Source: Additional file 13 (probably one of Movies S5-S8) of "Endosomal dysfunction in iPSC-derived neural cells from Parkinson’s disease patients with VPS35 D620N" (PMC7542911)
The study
The authors make induced pluripotent stem cells from healthy people and from patients with the VPS35 D620N mutation, differentiate them into neurons, and follow endosomes in living cells. VPS35 is part of the retromer, a complex that sorts cargo on endosomes.

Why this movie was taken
It belongs to a set of one-minute confocal recordings of neurites at 37 °C, about 42 days into differentiation and 16 to 24 h after transduction. One RFP marker is shown in grey: RFP-Rab5a (early endosomes) or RFP-Rab7a (late endosomes). Which marker, and whether the cell is control or patient, is not labelled. Single panel, 60 frames about 1 s apart; the clock runs from 0 to 58.951 s, with a colour bar for time beside it. Scale bar 5 µm.

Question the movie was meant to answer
How do labelled endosomes behave in these neurons over one minute?

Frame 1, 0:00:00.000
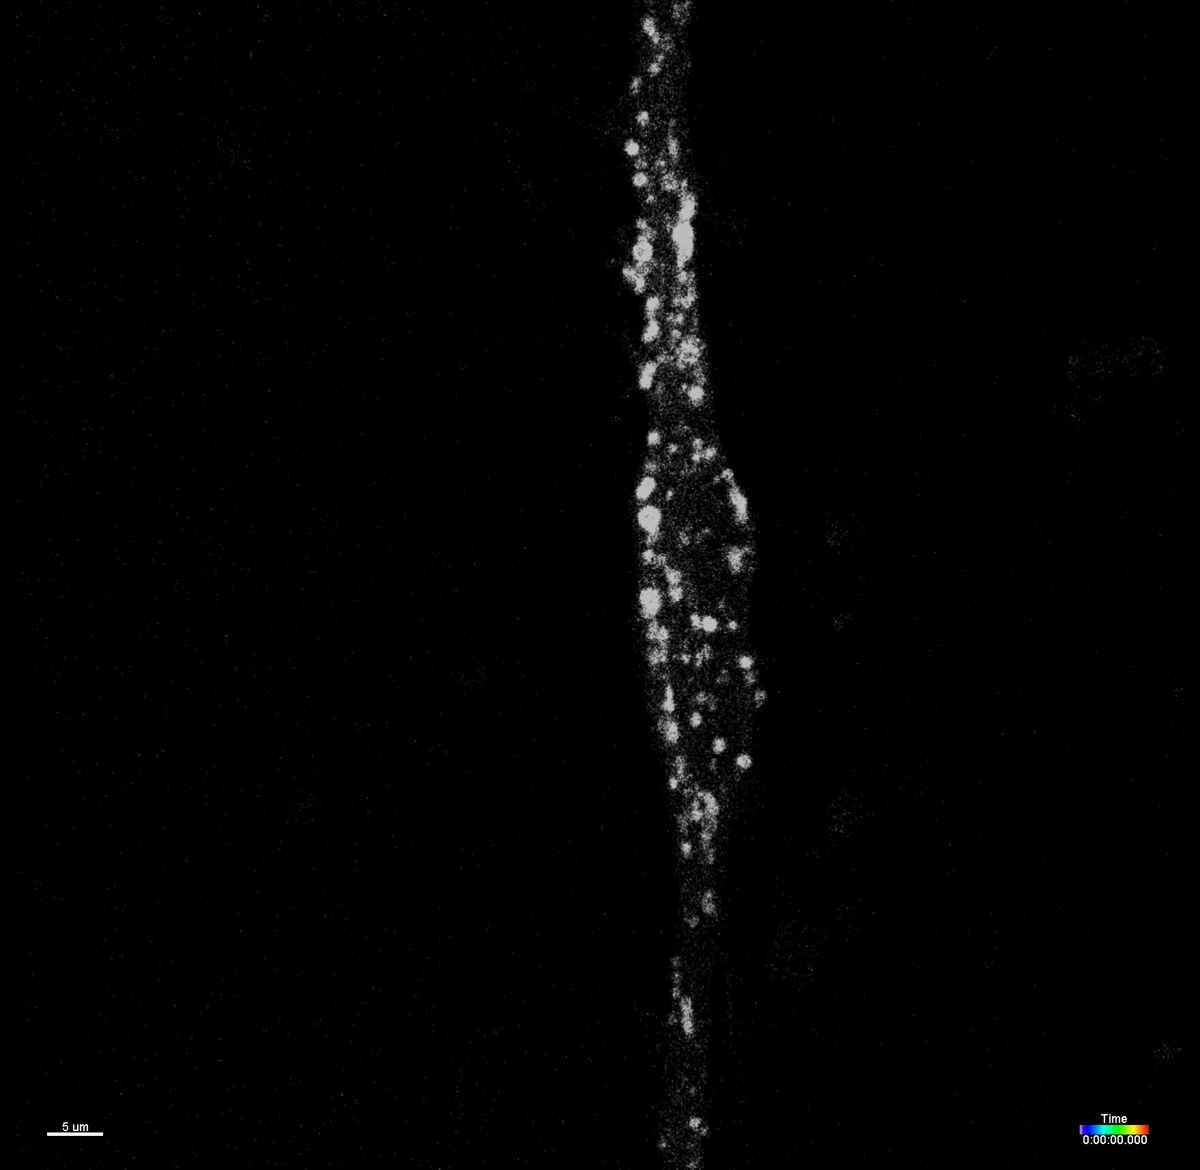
The neurite of a human iPSC-derived neuron relies on endosomes to sort material taken up from its surface. Rab GTPases give these membranes their identity: in cells generally, Rab5 marks early endosomes, where cargo is sorted and vesicles fuse, and Rab7 replaces it as they mature toward lysosomes [PMC7239660]. Rab7 helps recruit retromer [PMC5105194], whose VPS35 subunit is mutated in these patients and which rescues cargo from degradation. Dynein and kinesin haul endosomes along microtubules, with pauses and reversals, so one minute of imaging can test how many move, how far and which way. The recording carries no label, but its companion neurite movies are listed as both Rab5a recordings and the patient Rab7a one, so by elimination it probably shows Rab7a late endosomes in a healthy control.

At time zero the neurite is densely stocked with Rab-positive compartments, from dots near the resolution limit to bodies 1–2 µm across. A few look like rings, as expected if the Rab coats the membrane of an enlarged endosome, although a tight cluster could look similar; overexpression may itself enlarge them. Faint signal between them is probably cytosolic Rab. Endosomes crowd the thick stretch and the roughly 10 µm-wide swelling, many along its margins, and thin out in one narrower end. The dim middle of the swelling may hold a nucleus or other bulky organelle, so this could be a slender cell body or a varicosity. One frame cannot show motion.

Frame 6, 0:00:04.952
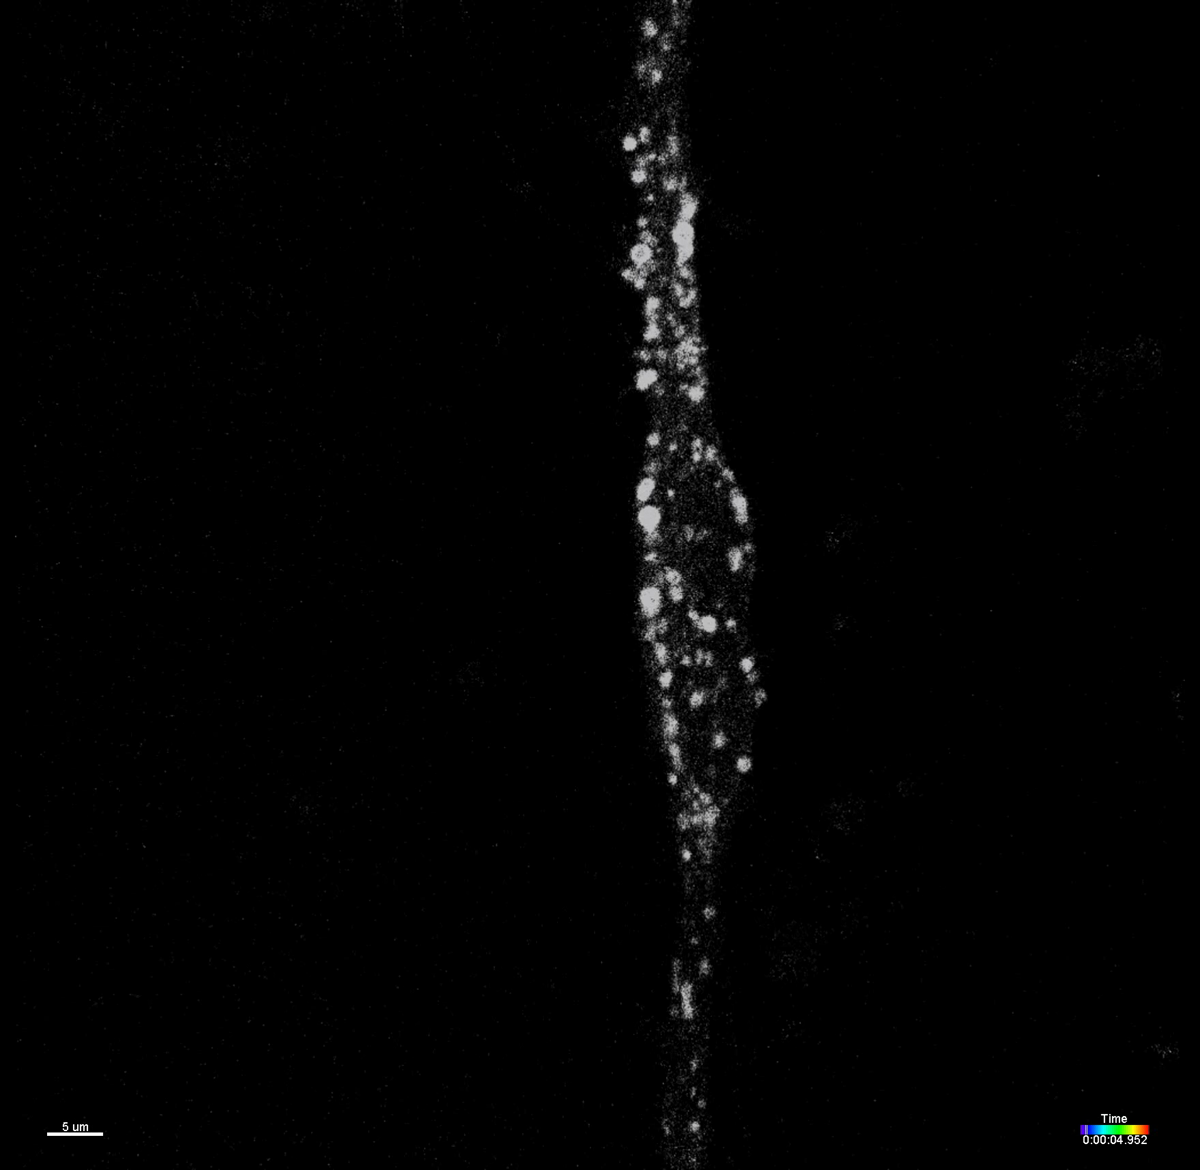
The neurite is moving some of its smaller endosomes along its length while most of the large ones stay put, so transport is selective rather than a drift of the whole process. Beyond the swelling, in the thin end, one small endosome leaves a neighbour and travels about 4 µm away from the swelling, covering nearly 3 µm of that in two seconds and then slowing. Such a burst and slow-down suggests a microtubule motor, though polarity is unknown, so dynein and kinesin cannot be told apart. The elongated body further along creeps about 1.5 µm the other way, so traffic is bidirectional. From its far tip a small endosome separates at about 2 s and moves outward, so the body is either shedding membrane or, more simply, losing one member of a cluster.

Inside the swelling, one endosome moves steadily about 2 µm and reaches a fainter one; they now overlap, but docking, fusion and simple passing look alike here. The largest bodies on the margin barely shift, perhaps tethered or held by opposing motors. One ring in the thick stretch persists with a clearer dim centre, which favours a Rab-coated, enlarged endosome over a chance cluster.

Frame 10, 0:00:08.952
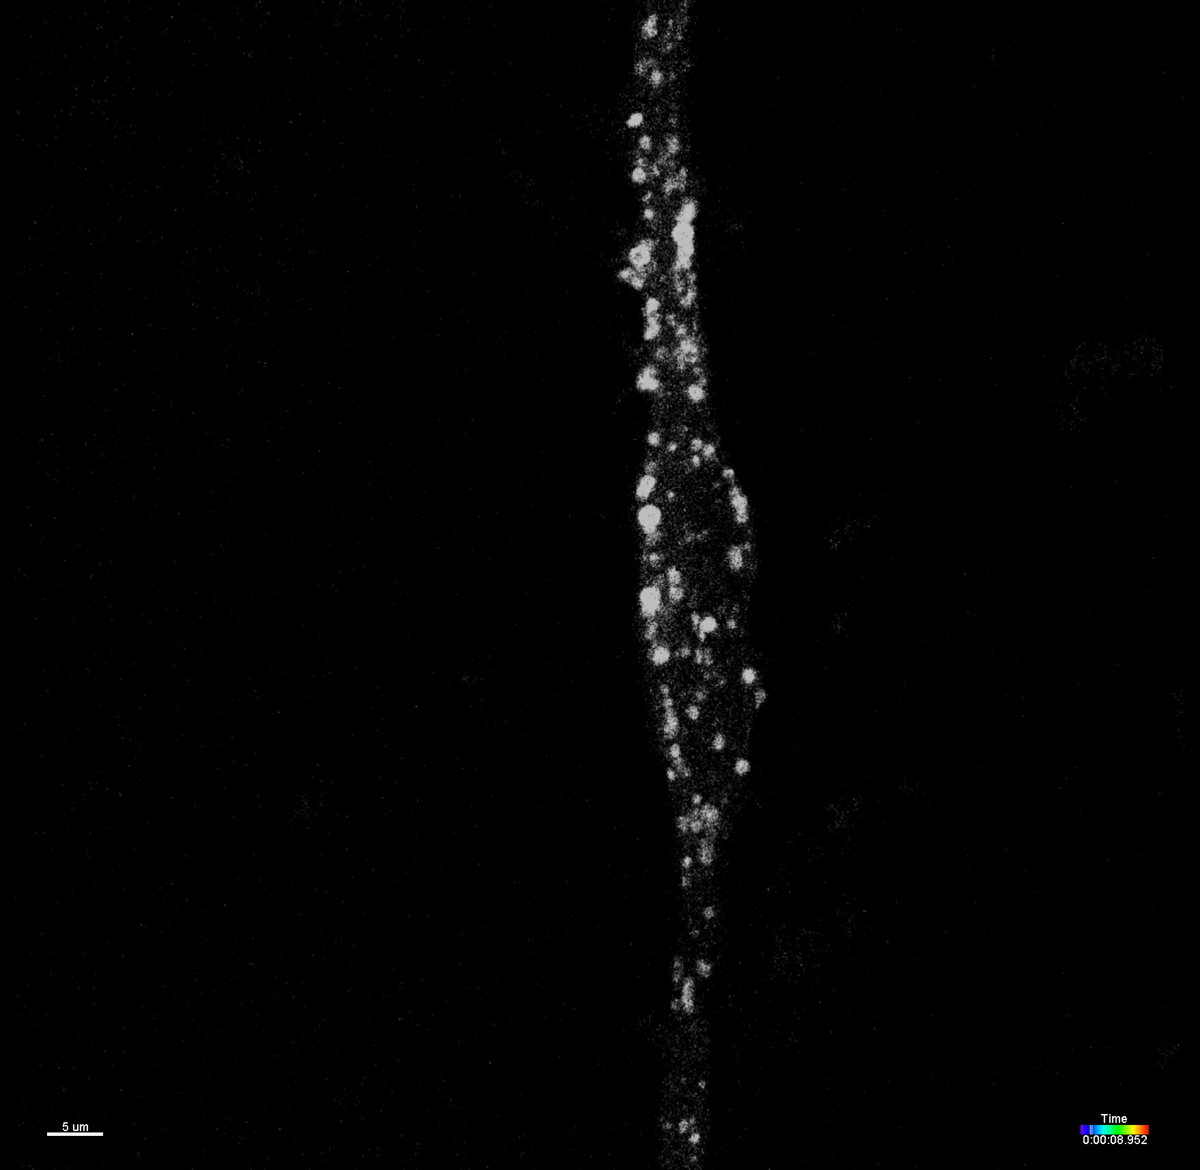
The neurite keeps sending single endosomes on short runs while its largest ones hold position. Along the margin of the thick stretch, a bright endosome about 1 µm wide advances nearly 3 µm away from the swelling within about three seconds, then slips back slightly and stalls. A fainter endosome beside it passes the other way, moving about 1 µm toward the swelling, so the two move under separate control, as expected of motor hauling; fairly large endosomes can move too.

On one margin of the swelling, an endosome moves about 2 µm toward its neighbour over three to four seconds. The pair has since looked like one compact, brighter spot, but only for a second or so. Endosomes in general fuse with their own kind through Rab effectors and SNAREs, but tight docking below the resolution limit would look the same. On the opposite margin another endosome shifts about 1 µm toward the thin end.

In the thin end, the small endosome that left the tip of the elongated body is probably the one that now runs about 5 µm outward in two seconds, at over 2 µm/s, and stops beside a bright endosome that is itself creeping outward. Crowding there keeps its identity short of certain.

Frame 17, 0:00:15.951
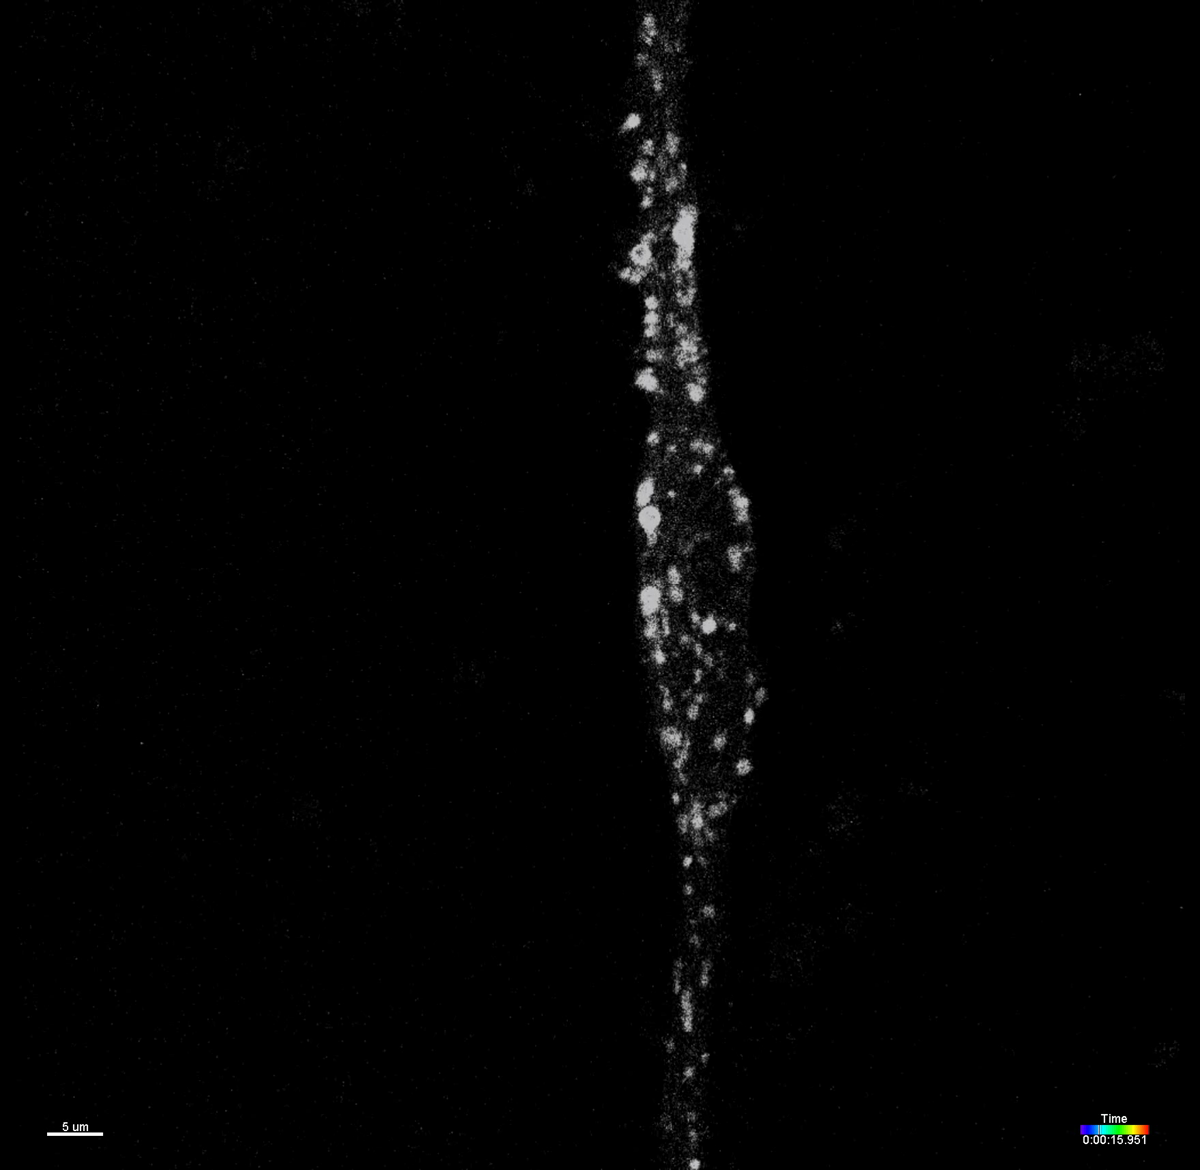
The neurite still works in short, separate runs, and the clearest is in the swelling. The bright endosome on one margin, the one that earlier edged toward the thin end, now advances about 3.5 µm that way. It starts slowly, covers most of the distance around 10 to 13 s, then stalls. It passes a fainter endosome that stays put, so close contact does not by itself mean fusion. The faint spot left near its starting point was already beside it at the outset, so it is a separate endosome unmasked by the departure and not membrane shed by it.

On the opposite margin, several small endosomes in a row gather into a compact body about 1.5 µm wide. Clustering or fusion could produce this. In the thick stretch, an apparently single elongated body resolves into a row of dots, so at least some long bodies are probably several endosomes lined up.

In the thin end, the elongated body creeps about 1.5 µm away from the swelling, reversing its earlier direction. A small endosome, probably the one that ran out earlier, heads back about 5 µm toward that body, while its bright neighbour continues nearly 3 µm outward. Such reversals and crossings are expected if opposing motors compete on each cargo. The largest bodies on the margins still hold position.

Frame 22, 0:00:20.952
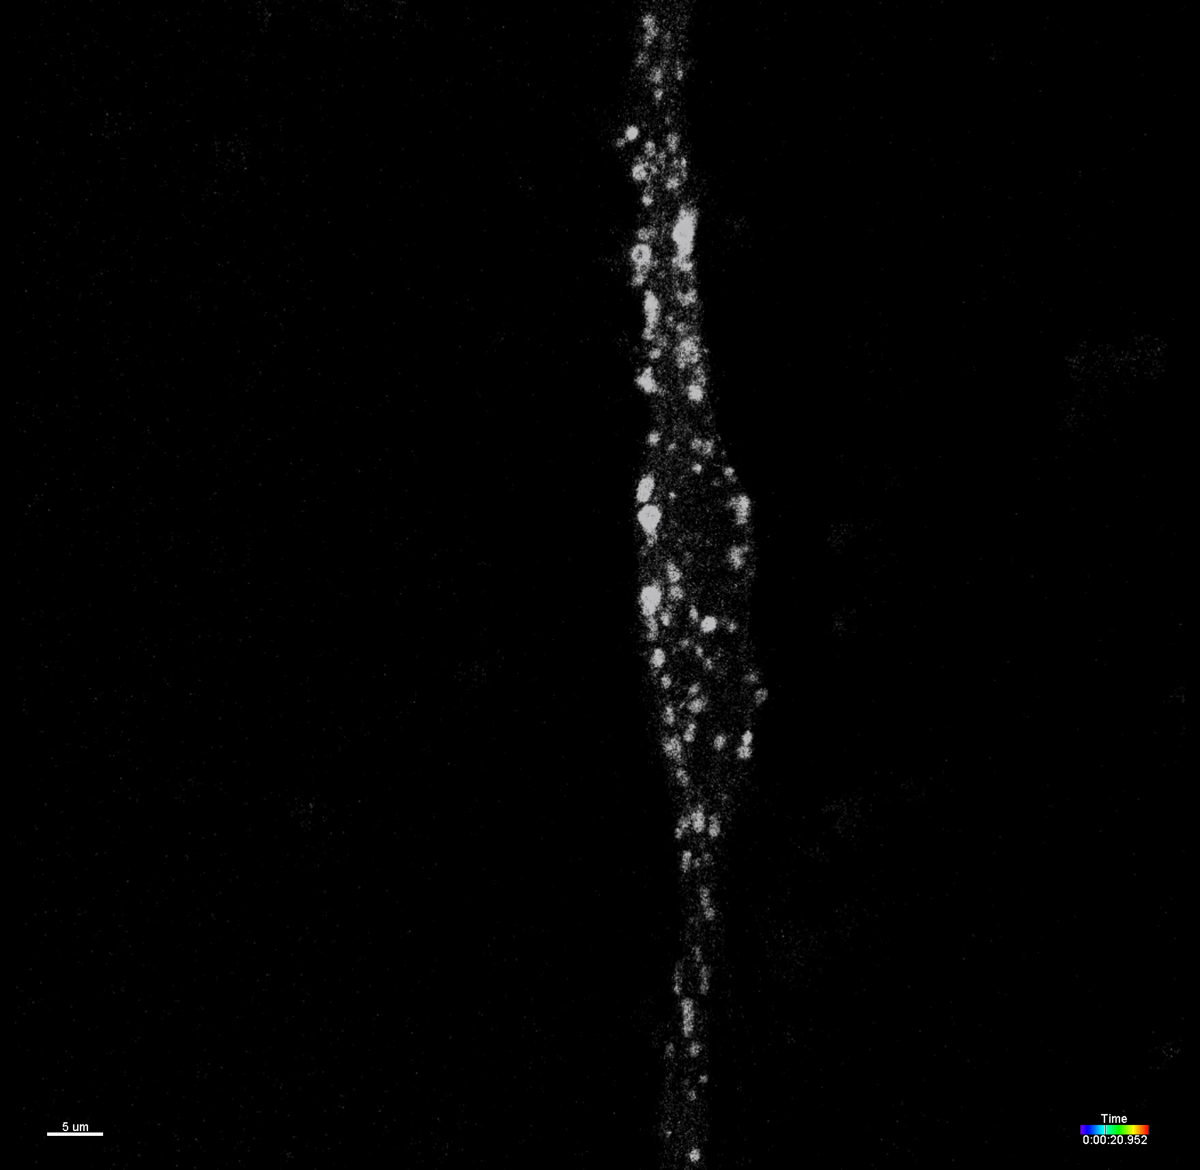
The neuron now brings two endosomes together on one margin of the swelling, and each makes its own move. The earlier long-distance runner holds still, then jumps nearly 2 µm toward the thin end within about a second, around 18 to 19 s. The other, which had sat nearer the thin end since the start, drifts about 1.2 µm back to meet it. They end in contact but remain two resolvable bodies, which fits docking or a shared stopping point and gives no sign of fusion. The runner's jump resumes its earlier direction after a pause of about four seconds, as expected of intermittent motor activity.

On the opposite margin, the compact spot formed near 9 s lets a small endosome go about 2 µm toward the thin end, which weakens the case that its members had fused. In the thick stretch, the row of dots closes into one elongated body again, so these are probably loosely linked endosomes, though small focus shifts could also blur them together. The Rab-coated ring keeps its dim centre.

In the thin end, the small returning endosome completes a round trip and touches the elongated body it had left. Nearer the swelling, another arrives beside a stationary compact body after a run of about 2–3 µm.

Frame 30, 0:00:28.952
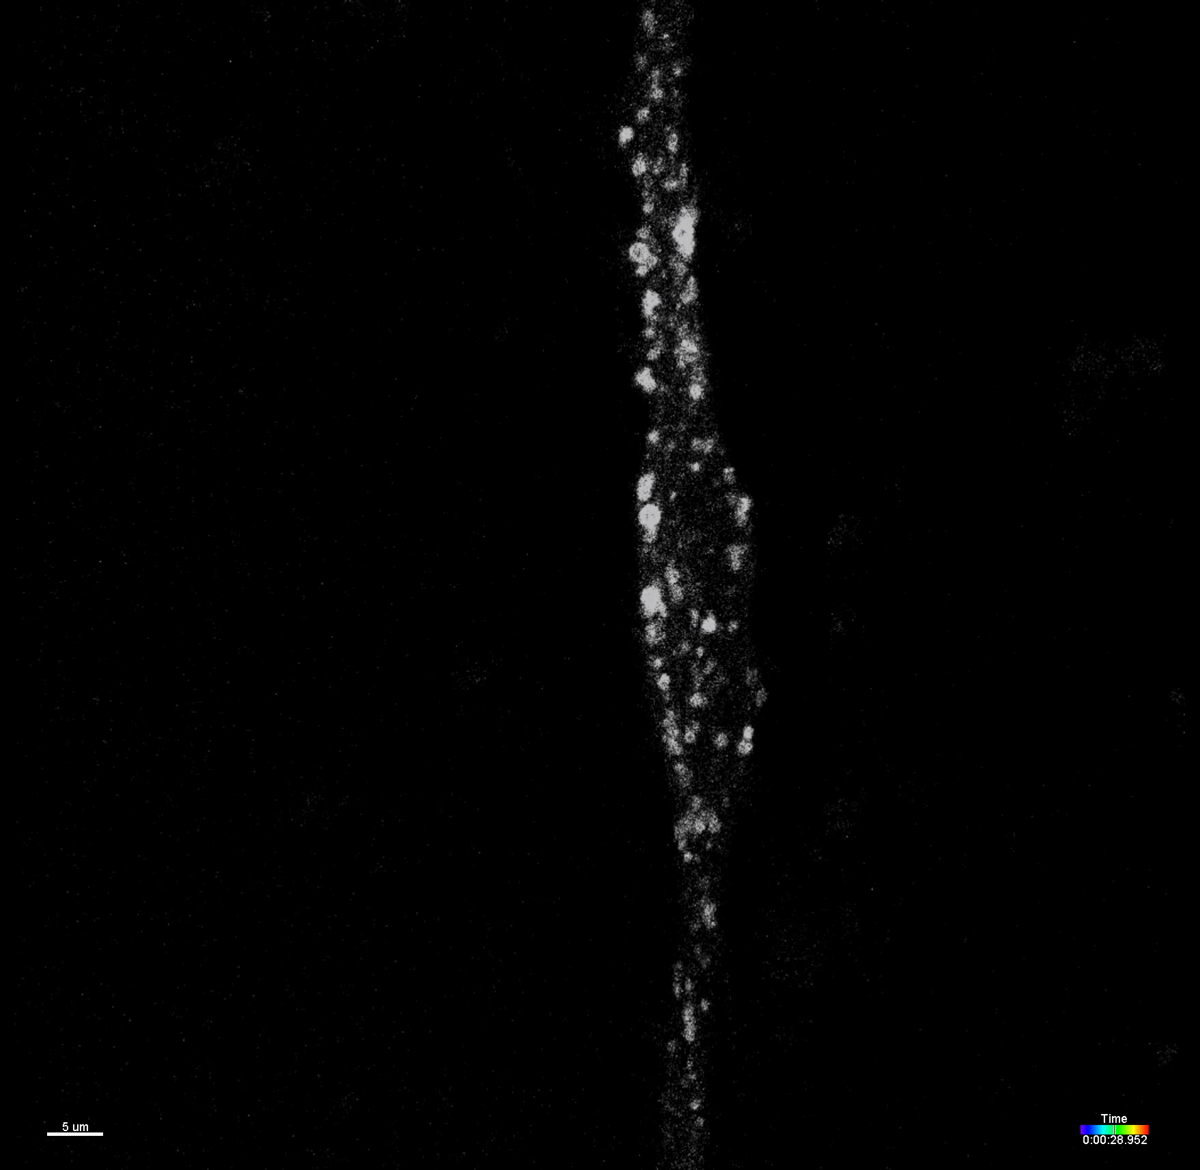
The neuron keeps its swelling mostly stationary while a few endosomes make short moves. On the margin where endosomes gathered earlier, the compact spot and the small endosome it had let go close up into one elongated body by about 23 s, then part again by about 26 s. The brighter one now lies about 2 µm nearer the thin end, with a fainter one left near the starting point. Joining and parting twice argues for reversible contact, though a brief exchange of membrane would not show.

On the opposite margin, the pair that met around 19 s drifts less than 1 µm together toward the thick stretch, yet is still two resolvable bodies some ten seconds later. Lasting contact without merging favours docking or a shared anchor over fusion. In the thick stretch, the elongated body shortens to a compact one with separate dots beside it, again suggesting a loose cluster. The ring persists, with small endosomes pressed against its side.

Far along the thin end, the bright endosome that had crept outward now reverses and travels about 4.5 µm back toward the swelling, fastest around 22 to 25 s. Nearer the swelling, the new arrival stays with the compact body, and the two form one longer shape. The large margin bodies remain in place.

